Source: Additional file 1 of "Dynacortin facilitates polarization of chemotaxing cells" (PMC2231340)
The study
The authors study what dynacortin does in Dictyostelium discoideum amoebae moving toward a chemoattractant, by imaging the tagged protein, depleting it from cells, and testing its effect on actin with purified proteins.

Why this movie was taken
It is part of the basic description of where dynacortin is during chemotaxis. Wild-type cells express GFP-dynacortin (the grey-scale signal; brighter means more tagged protein, or a thicker part of the cell, since this is not an optical section). Cells were starved and pulsed with cAMP to make them aggregation-competent, then exposed to cAMP released from a micropipette (1 µM cAMP in the methods). The pipette position is not marked in the two frames seen. Single panel, wide-field epifluorescence, 40× NA 1.3 objective with 1.6× optivar. The caption gives 15 s between frames; the file has 119 frames, some apparently repeated, so the total time is uncertain. No clock or scale bar is visible in those frames.

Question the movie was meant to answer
How is GFP-dynacortin distributed within cells exposed to a cAMP source, and does its distribution change over time?

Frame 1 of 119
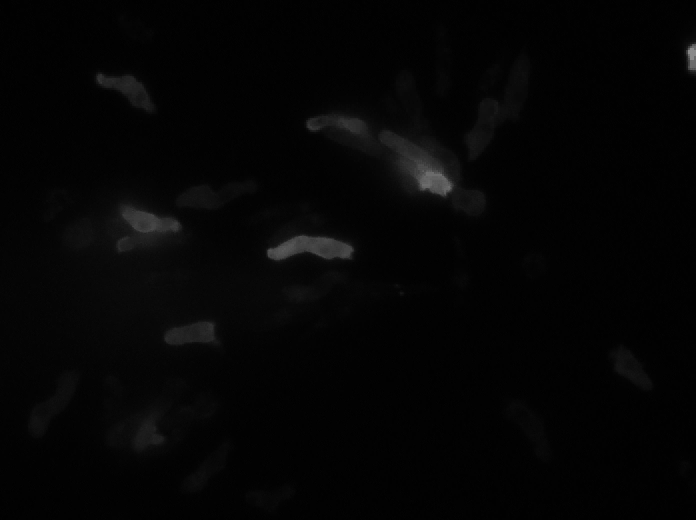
These starved *Dictyostelium* amoebae are already polarized and probably crawling up a cAMP gradient. A faint tapered structure, probably the micropipette, ends in small specks just beyond and below one end of the bright central cell. Many long axes, however, cross roughly a body length above that tip, so the cells may not yet be aligned with it, and one frame cannot show direction of travel.

From other work, cAMP binds G protein-coupled receptors around the cell, and signalling through Ras, PI3K and Rac is strongest on the side facing the source. Arp2/3-driven actin assembly there pushes out pseudopods, while myosin II contracts the rear and restrains the flanks. Crosslinkers such as dynacortin tie filaments into a network, setting how stiff the cortex is and how readily it deforms. The movie asks whether GFP-dynacortin gathers where actin is being remodelled, and whether it shifts as cells move.

At this moment GFP-dynacortin fills the cytoplasm of the bright central cell fairly evenly, with only slightly stronger signal at its ends. A neighbour has a faintly brighter rim along its blunt, inward-facing end, perhaps cortical protein at a leading edge. The brightest patch, at one end of an elongated cell above centre, could be enrichment, but thickness or an overlapping cell could also explain it. Large brightness differences between cells probably reflect uneven expression, and partly focus.

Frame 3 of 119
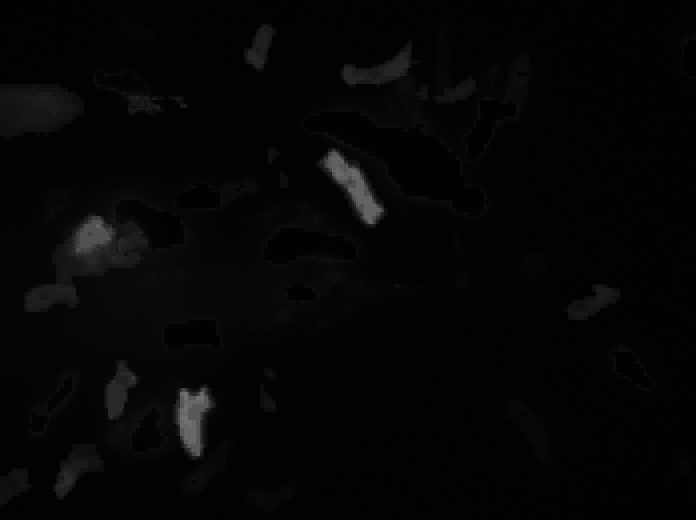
These amoebae remain polarized, but how they moved since the last note cannot be read. The bright cells now lie in entirely new places with new shapes, displaced by more than a body length. Chemotaxing *Dictyostelium* typically crawl roughly 10 µm per minute, so 30 s should carry a cell less than its own length. The sequence has probably jumped in time or to another field, so the source position guessed earlier may not apply here. The dark silhouettes where cells lay before are video-compression remnants, not cells lacking GFP-dynacortin.

Within the new cells, GFP-dynacortin again fills most of the body: the elongated cell near the centre is bright from end to end. A bright cell below and to its left has two short projections at one end, probably a splitting pseudopod, since *Dictyostelium* often makes new pseudopods by dividing existing ones. The projections are about as bright as the body, but this coarse image could hide a thin cortical enrichment.

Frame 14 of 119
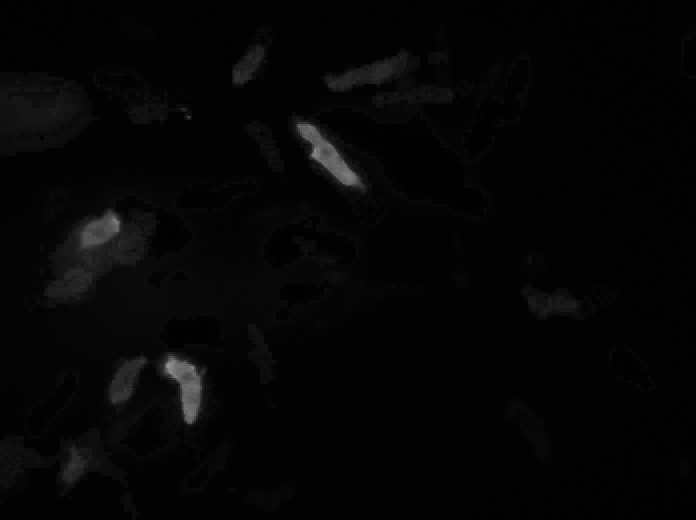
The amoebae are now clearly chemotaxing: cells from several sides advance toward a region left of and above the field's centre, so the cAMP source probably lies there. The central elongated cell has moved about half a body length with its upper-left end leading, while the forked cell climbs from below and the dim cell on the far side crawls inward. Repeated frames leave speed uncertain.

The forked cell's two projections were indeed at its leading end. The one nearer the source became the new front, while the other fell back as a bump along the flank, bending the cell. Probably actin assembly persisted where receptor signalling was stronger and contraction withdrew the loser.

GFP-dynacortin is now brighter along that cell's advancing edge and on the source-facing edge of the bright cell at left. The central cell earlier brightened at both ends, so the rear cortex may also recruit it. Crosslinking of new front actin fits, but thickness remains an alternative.

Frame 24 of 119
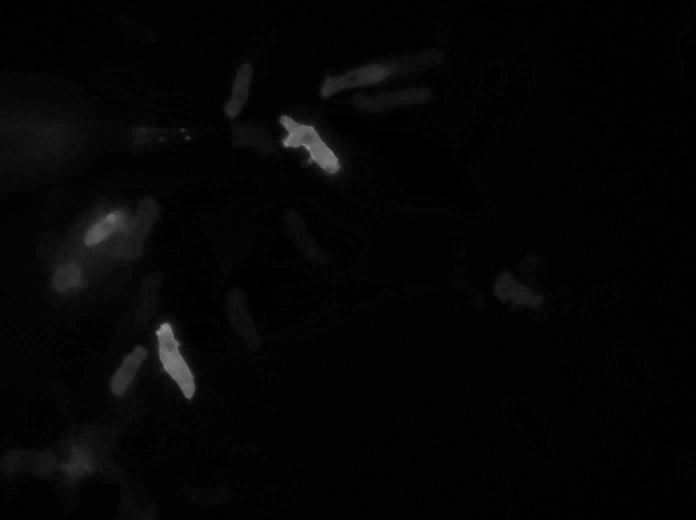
The amoebae are closing on a source that can now be identified: the faint tapered structure entering from the left is probably the micropipette, and its tip lies where the cells converge, supporting the last estimate. The dim cell nearest the tip swings its long axis toward it, and the cell above moves down.

The formerly forked cell absorbs its flank bump and straightens, its front advancing further than its rear, so one pseudopod now dominates. The central cell does the reverse: its rear retracts further than its front advances, and the shortened cell splits its front into two projections, one facing the tip. Probably myosin II pulls in the rear while actin assembly restarts on the tip-facing side.

GFP-dynacortin outlines these new projections and also the central cell's rear, which brightens intermittently. Thin edges brighter than the thicker body favour cortical enrichment over thickness, at both poles rather than the front alone. A dark spot in the bright cell bodies is probably a nucleus or vacuole excluding the protein.

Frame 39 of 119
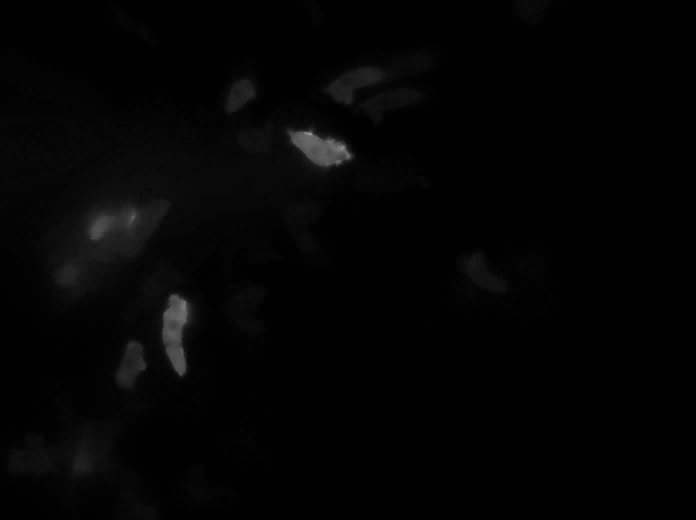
The amoebae are repolarizing toward a source that has moved. About halfway through this interval the micropipette's glow and tip specks leave their earlier place and reappear beyond the central cell's rear, more than two body lengths away.

The central cell reverses almost completely. Within about a minute of the move, counting only distinct frames at 15 s each, its former rear starts to push outward, and at about the same time its old front, still spiky, begins to pull back and taper. Neighbours mostly bud from their sides instead. The paired cells above bulge toward the new tip, and the formerly forked cell keeps advancing but widens and splits its front toward that side. Probably receptor signalling restarts actin assembly on the newly stimulated side while the old front loses support and contracts.

GFP-dynacortin changes in steps at the central cell's former rear: the edge brightens, a dim lobe swells beyond a bright line, and then bright patches fill the new protrusions. The formerly forked cell's source-facing edge brightens too. This suggests that the protein redistributes with new actin, although the shrinking old front also stays bright, and a thin lobe or a thick ruffle would look dim or bright anyway.

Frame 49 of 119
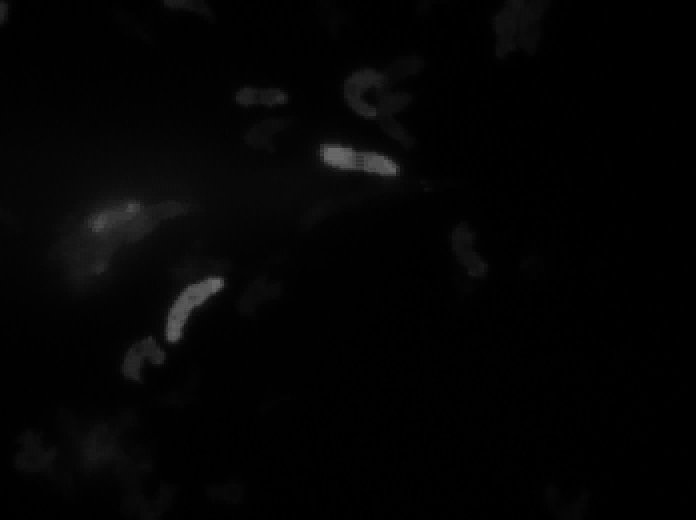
The amoebae complete their reorientation toward the moved source, and cells now approach its speckled tip from several sides, supporting that position. The central cell's reversal becomes true locomotion: its many small protrusions resolve into one front that stretches toward the tip, while the former front withdraws behind it as the tail. Probably competing patches of actin assembly give way to one dominant site as contraction settles at the opposite end.

Other cells steer without reversing. The formerly forked cell sends a thin hook from its source-facing corner, which broadens into the new front and bends the body as the rear shortens. Its dim neighbour and one of the paired cells curl into crescents, keeping old and new ends for now.

GFP-dynacortin brightens the hook and the central cell's new front as they form, then spreads more evenly behind them; the central cell's tail corner also stays bright for a time. That fits recruitment to remodelling cortex at both poles, but coarse compression now hides any thin rim.

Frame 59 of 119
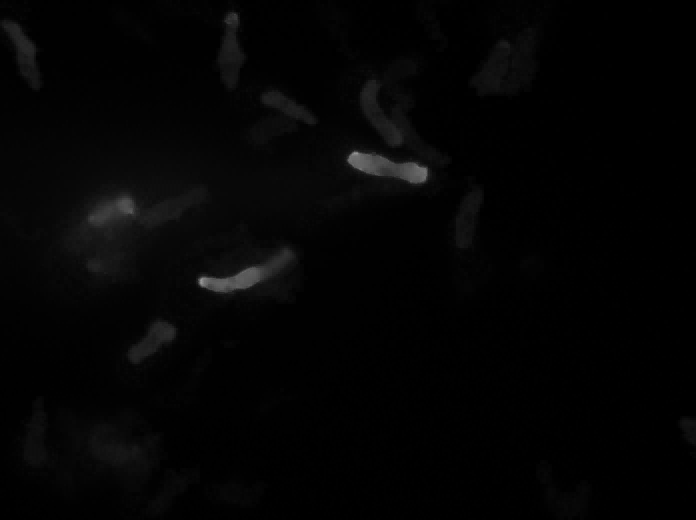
The amoebae settle into steady chemotaxis along their new axes. The central cell's front reaches the place where the source specks lay, and its rear keeps pace. A narrow, faint tongue extends first, then broadens into a blunt front, probably as actin assembly spreads sideways. The curled cells straighten toward the tip, abandoning their second ends, and others arrive from above.

GFP-dynacortin returns to the edge of the central cell's broadened front, brightest at its corners, while the rear also keeps a bright cap. The formerly forked cell straightens and then bends again; its advancing third turns dim and blurred as its tail narrows to a bright point. That front has probably lifted out of focus, perhaps over a dim neighbour, so its dimness does not show loss of dynacortin. A cell descending from above likewise ends in a bright trailing knob. Bright tails in several cells strengthen the case for accumulation at both poles, probably in contracting rear cortex, although a rounded tail is also thicker.

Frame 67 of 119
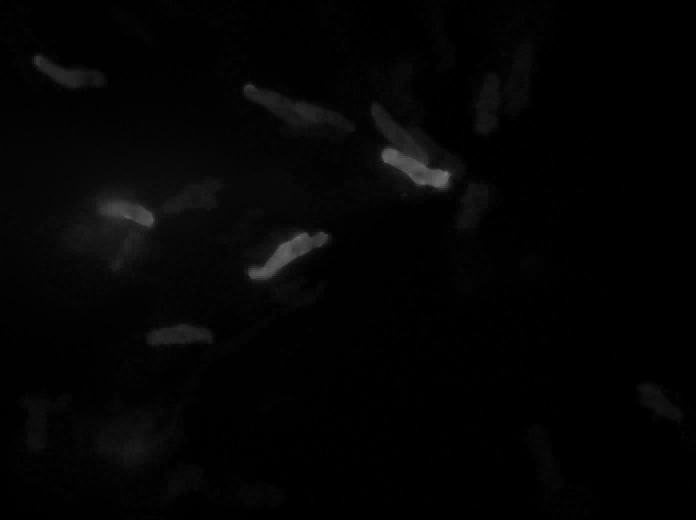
Chemotaxis continues, and two amoebae now travel in file. The cell descending from above bends toward the source and brings its front against the tail of the cell ahead. In other work, such streaming needs cAMP relayed from the leading cell's rear, where adenylyl cyclase is delivered (PMC5445419); here both may simply be tracking the pipette. A cell farther out briefly sends out several protrusions, then resolves them into one source-directed axis, again suggesting competition between fronts.

The formerly forked cell's dim front regains brightness and sharp edges, supporting the focus explanation. It then extends a narrow finger. The central cell gains little ground: its rear advances more than its front. Midway, GFP-dynacortin forms a bright line across its front while a dimmer lobe pushes beyond, and by the next distinct frame the line has gone and the lobe has brightened. Either a thin pseudopod starts ahead of older crosslinked cortex, or the membrane has lifted off as a bleb, which leaves a cortical actin scar behind it (PMC5051935). Blebs form in under a second and their scars vanish within seconds, so 15 s frames cannot decide; in that study cells under buffer mostly made pseudopods.

The formerly forked cell's tail cap peaks at about twice the cell's typical brightness and fades to near normal within about a minute as its rear advances, while the following cell's tail knob persists. Rear enrichment therefore looks transient, perhaps tied to bouts of contraction.

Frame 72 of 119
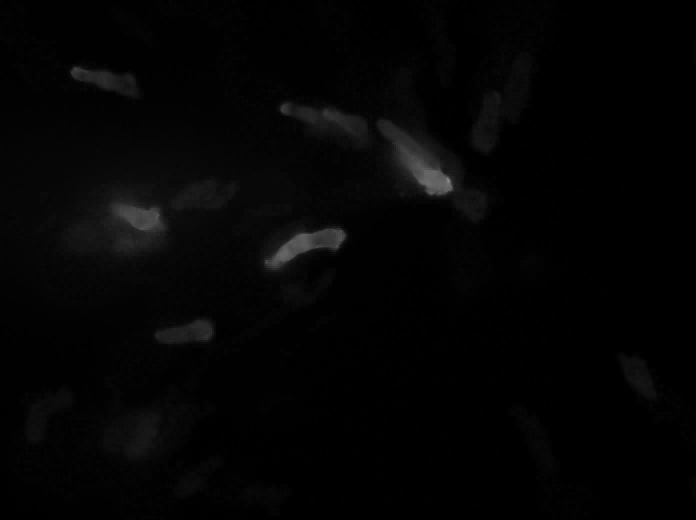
The amoebae keep crawling toward the source, but those already there stop gaining ground. The central cell's front barely advances, while its rear turns dim and blurred along the faint neighbour beside it. That rear has probably lifted out of focus over the neighbour, so its fading does not show loss of dynacortin. Distant cells still arrive, and the follower in the file closes up until its front seems to overlap the cell ahead.

The formerly forked cell shows how a new front matures. Its narrow finger widens to nearly body width, first dimmer than the body behind it, then gaining a bright GFP-dynacortin rim and corners while the rear pulls in. This supports the idea that protrusion begins thin and the crosslinker accumulates as actin assembly spreads sideways, although thickening of the front contributes too. The central cell's front likewise becomes ragged with bright edge points, probably small ruffles.

A small bright spot returns at the formerly forked cell's tail as it retracts, fitting intermittent rear enrichment.

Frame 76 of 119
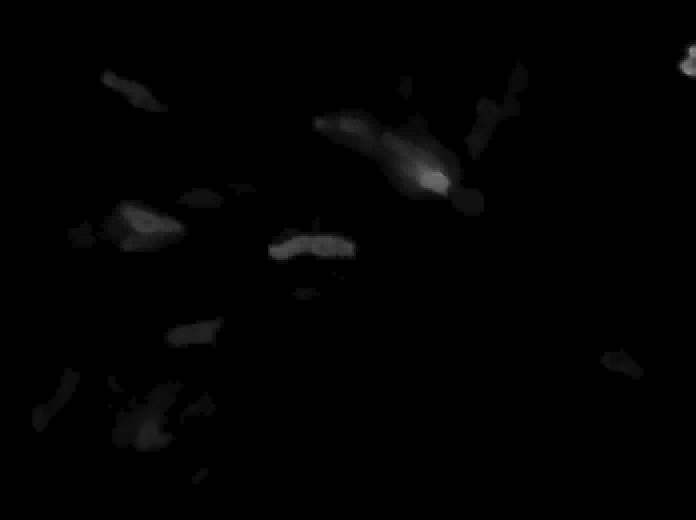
The cAMP source is probably being moved again, before the amoebae have responded. Three blank frames interrupt the sequence, and the picture that opened the movie fits this gap: its cells nearly match those that reappear, and its pipette tip lies about one body length below the place where cells had gathered. The amoebae still hold their earlier courses. The central cell's front stalls at the old site, and the file from above closes the gap until its front meets or overlaps that cell's blurred rear. This could be the start of head-to-tail streaming, but cells sharing a target would also collect this way.

The bright cell at left resolves its ragged, lobed front into a single taper, and the cell below it pushes out a narrow corner from its blunt front. In both, one site of actin assembly has probably outcompeted its neighbours. The formerly forked cell advances modestly and swings its tail into line, partly straightening. A bright cell also enters from the far edge.

GFP-dynacortin remains strong at the central cell's front and in the formerly forked cell's tail, again fitting both poles. Coarser compression here hides thin rims and the pipette, so the absence of a rim does not show dynacortin leaving the cortex.

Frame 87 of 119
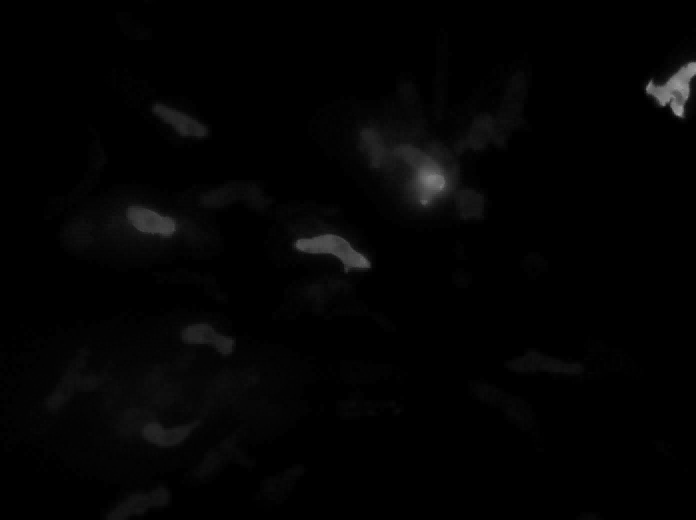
The amoebae are turning toward a moved source. A faint tapered glow, probably the micropipette, now ends in specks more than two body lengths below the central cell, and several fronts swing that way.

Most turn without reversing. The formerly forked cell bends one front corner down within about a minute of the blank frames, and that corner lengthens into the new front as the tail pulls in. The cell below it withdraws the narrow corner noted earlier and extends the opposite one, so the earlier "winner" was only temporary. The central cell rounds up and puts out small points on its lower side, while a dim cell on the far side elongates inward. Probably receptor signalling favours actin assembly at whichever existing corner now faces the source.

The bright cell entering from the edge gives the clearest view of dynacortin. GFP-dynacortin rims its broad front around a darker interior, probably a nucleus or vacuole, before that front splits into two bright projections. A bright edge beside a darker body favours cortical enrichment, although ruffles may thicken that edge. Splitting fits local actin assembly persisting at two sites along one front. The formerly forked cell's new tip also has a bright margin.

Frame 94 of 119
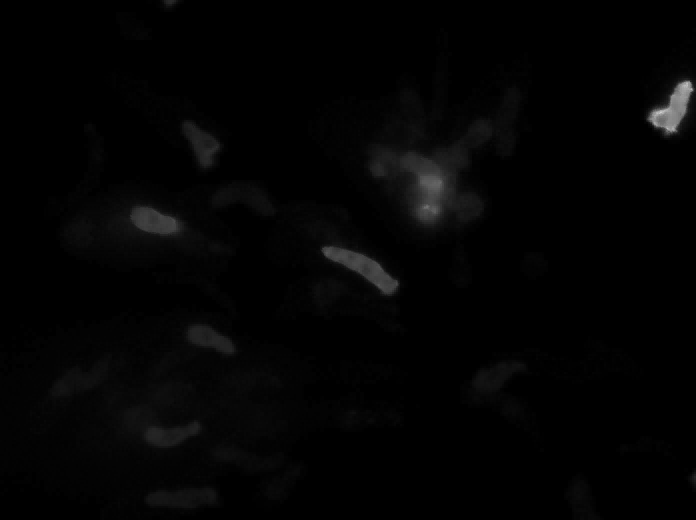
The amoebae carry through their turn, and several axes now aim below the central cell, toward the moved source. The formerly forked cell straightens and advances about a third of its length, its bent corner now a blunt front with the tail drawn in behind. The small points under the central cell give way to a bright lobe. A cell to the upper left widens into a triangle with one corner swinging down, while two bright cells at left barely advance.

The bright cell at the edge drops one of its two projections. The inward one shrinks to spikes while the lower one broadens, then bends inward. The source lies diagonally between the two, so neither projection had a clear advantage at first. Probably chance or local history decided which survived, and the winning front then steered, so winning a competition does not fix direction.

GFP-dynacortin lines this winning front around a dark pocket that stays near the leading end, perhaps a vacuole or macropinocytic cup rather than the nucleus. Its tail brightens sharply, then fades as the rear moves in, again suggesting brief enrichment in contracting rear cortex, though thickening could contribute.

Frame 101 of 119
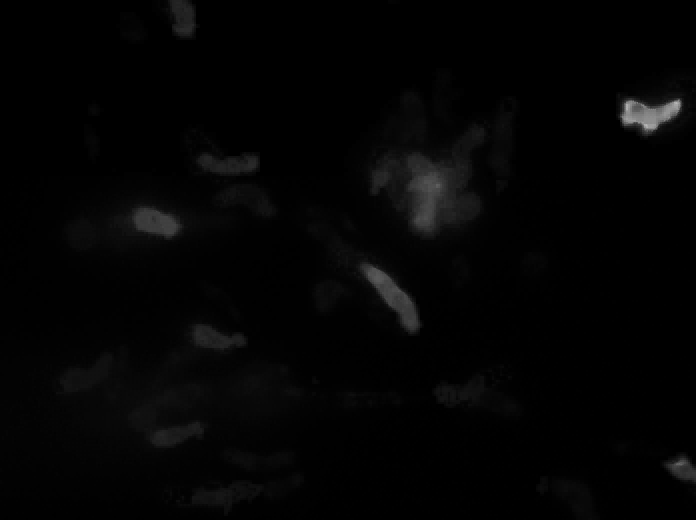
The amoebae carry the new turn into locomotion, and their paths continue to favour a source below the central cell. The formerly forked cell advances downward, its rear shortening toward the front; the dim cell on the opposite side crawls inward, and another bright cell enters from that side. The triangular cell's lower corner hooks sideways and becomes the front while the old upper end withdraws, leaving the body turned nearly a quarter turn. Actin assembly has probably settled at that corner as contraction cleared the rest.

The bright edge cell swings into a crescent, tapers at its leading end, then broadens again. GFP-dynacortin rims this new front around the dark pocket, which survives the reshaping; that makes a transient macropinocytic cup less likely than a vacuole or nucleus. The tail tip also stays bright.

The central cell briefly shows a bright line along its lower edge, then a dimmer, blunt lobe extends there, again consistent with protrusion beyond crosslinked cortex, though overlap and defocus blur this cluster.

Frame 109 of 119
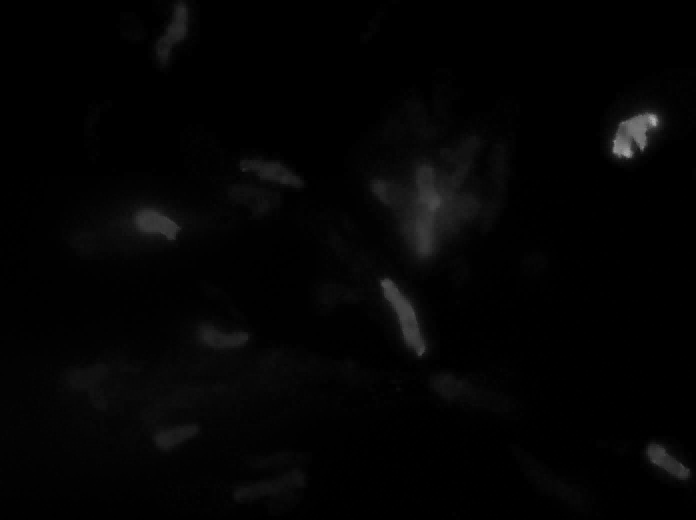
The amoebae keep converging below the central cell, and their axes now point near the formerly forked cell's front, so the source probably lies there. That cell advances with front and rear in step and narrows to a point, a sign that one front dominates. The once-triangular cell first bunches up with several protrusions, then stretches into a single source-directed axis. The cell entering from the lower side crawls fully into view with a blunt front.

The bright edge cell turns by building a new front on its flank. Spikes appear along its lower side as the tail pulls in, then a notch forms and deepens between two projections. GFP-dynacortin brightens the notch's rim as it forms, and later the tail tip, again marking both remodelling cortex and rear. Folded membrane could add thickness. The earlier dark pocket is no longer distinct, so its identity stays open.

The central cell again brightens at its lower edge before a dimmer lobe extends, though blur limits this reading.

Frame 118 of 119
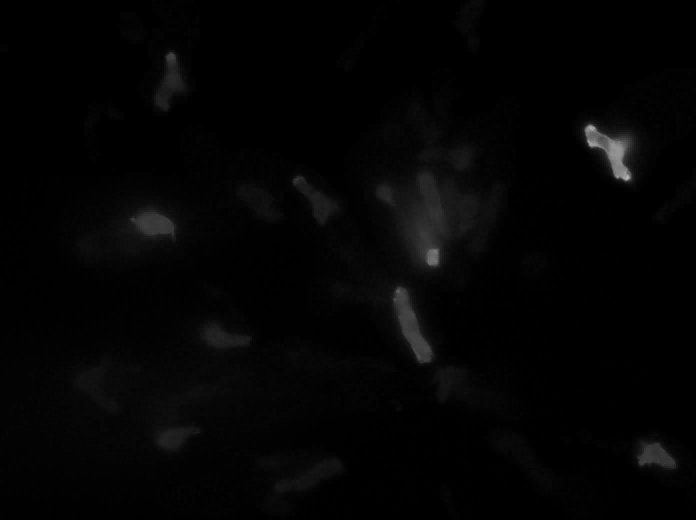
The amoebae keep closing on the source below the central cell, and those nearest it slow down. The formerly forked cell gains little ground: a spike beside its tip appears and is absorbed as the front becomes blunt. The once-triangular cell turns sharply, its rear contracting to a narrow tail behind a broad front. The cell entering from above also tapers behind, and both tails end in a bright GFP-dynacortin tip.

The bright edge cell's two projections separate into opposing arms, one directed inward, while its old tail withdraws from between them. GFP-dynacortin brightens both arm ends, so actin assembly probably persists at two competing fronts and the choice is unresolved.

A sharp, bright lobe appears at the lower end of the central, blurred cluster. Probably a front there has reached the glass and come into focus. Earlier brightening at that edge is therefore weak evidence for dynacortin enrichment.

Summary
Starved *Dictyostelium* amoebae probably chemotax by forming competing actin-rich protrusions, stabilising those best placed in the cAMP gradient and contracting elsewhere. Three of every ten file frames are repeats, so times below count distinct frames after frame 3 at 15 s each, about 20 min in all. Frame 1 is an out-of-order preview that belongs in the gap of blank frames 73–75, which explains the jump by frame 3.

By frames 14–24 (2–4 min), cells converged on a probable micropipette tip. The pipette was moved past the central cell at frames 29–30; within about a minute that cell's former rear pushed out while its old front began to withdraw, and by frame 49 (8 min) it was crawling in reverse. Most neighbours steered from a side or corner. Cells crawled steadily by frame 59 (10 min), and fronts near the tip stalled by frame 72 (12 min). The pipette was apparently moved again around the blank frames, to more than two body lengths below the central cell, and fronts turned toward it by frames 87–94 (15–16 min). Approach continued to frame 118 (20 min), when one bright cell still had two opposing fronts.

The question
The movie answers this partly. GFP-dynacortin fills the cytoplasm but appears locally enriched at cortex being remodelled, especially new protrusions and advancing edges (frames 24, 39, 72, 87, 94, 118). Averaged around whole outlines no continuous rim stands out, so any enrichment resolved here is local. The distribution changes: it brightens at new fronts as cells reorient (39–49) and evens out behind them. It also brightens at rears, often briefly (24, 61, 93), so enrichment is not exclusive to the front. Without a volume marker, thickness and ruffles remain alternatives, and compression hides thin rims. In the paper's TIRF movies, where thickness counts for little, some thin protrusions are as bright as or brighter than the body, though closeness to the glass matters there. Brightening in the central cell's late, blurred cluster is poor evidence. First exposure to cAMP is not seen, but the pipette moves allow responses to be timed.

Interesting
1. The central cell reversed polarity after the first pipette move, whereas neighbours mostly steered, and most cells steered after the second. The first move put the tip directly behind the central cell, so the angle of the new source may decide. Front memory or gradient steepness could also matter. The reversal is clear; the cause is a guess. Moving the pipette by set angles and distances, with PI3K-product and myosin II reporters, would test it.

2. New lobes sometimes began dim beyond a brighter edge, then brightened (36–40, 63–64, 67–72). Dynacortin may accumulate after initial protrusion. Some lobes could instead be blebs, which leave an actin scar behind (PMC5051935), although cells under buffer mostly made pseudopods in that study. Confidence is low to moderate, because a thin lobe also looks dim. Imaging by TIRF or confocal at several frames per second, with membrane and actin reporters and a volume dye, would separate these and measure any lag.

3. Bright tails could fade as the rear advanced. In the formerly forked cell the tail reached about twice the cell's median brightness at frame 61 and was near normal by frame 69, a little over a minute later. This suggests recruitment during contraction. Confidence is moderate for the fading but low for the mechanism, since rounded tails are thicker and focus shifts. Ratio imaging with myosin II, micropipette aspiration of the cortex, and myosin II-null cells could separate recruitment by stress from thickness.

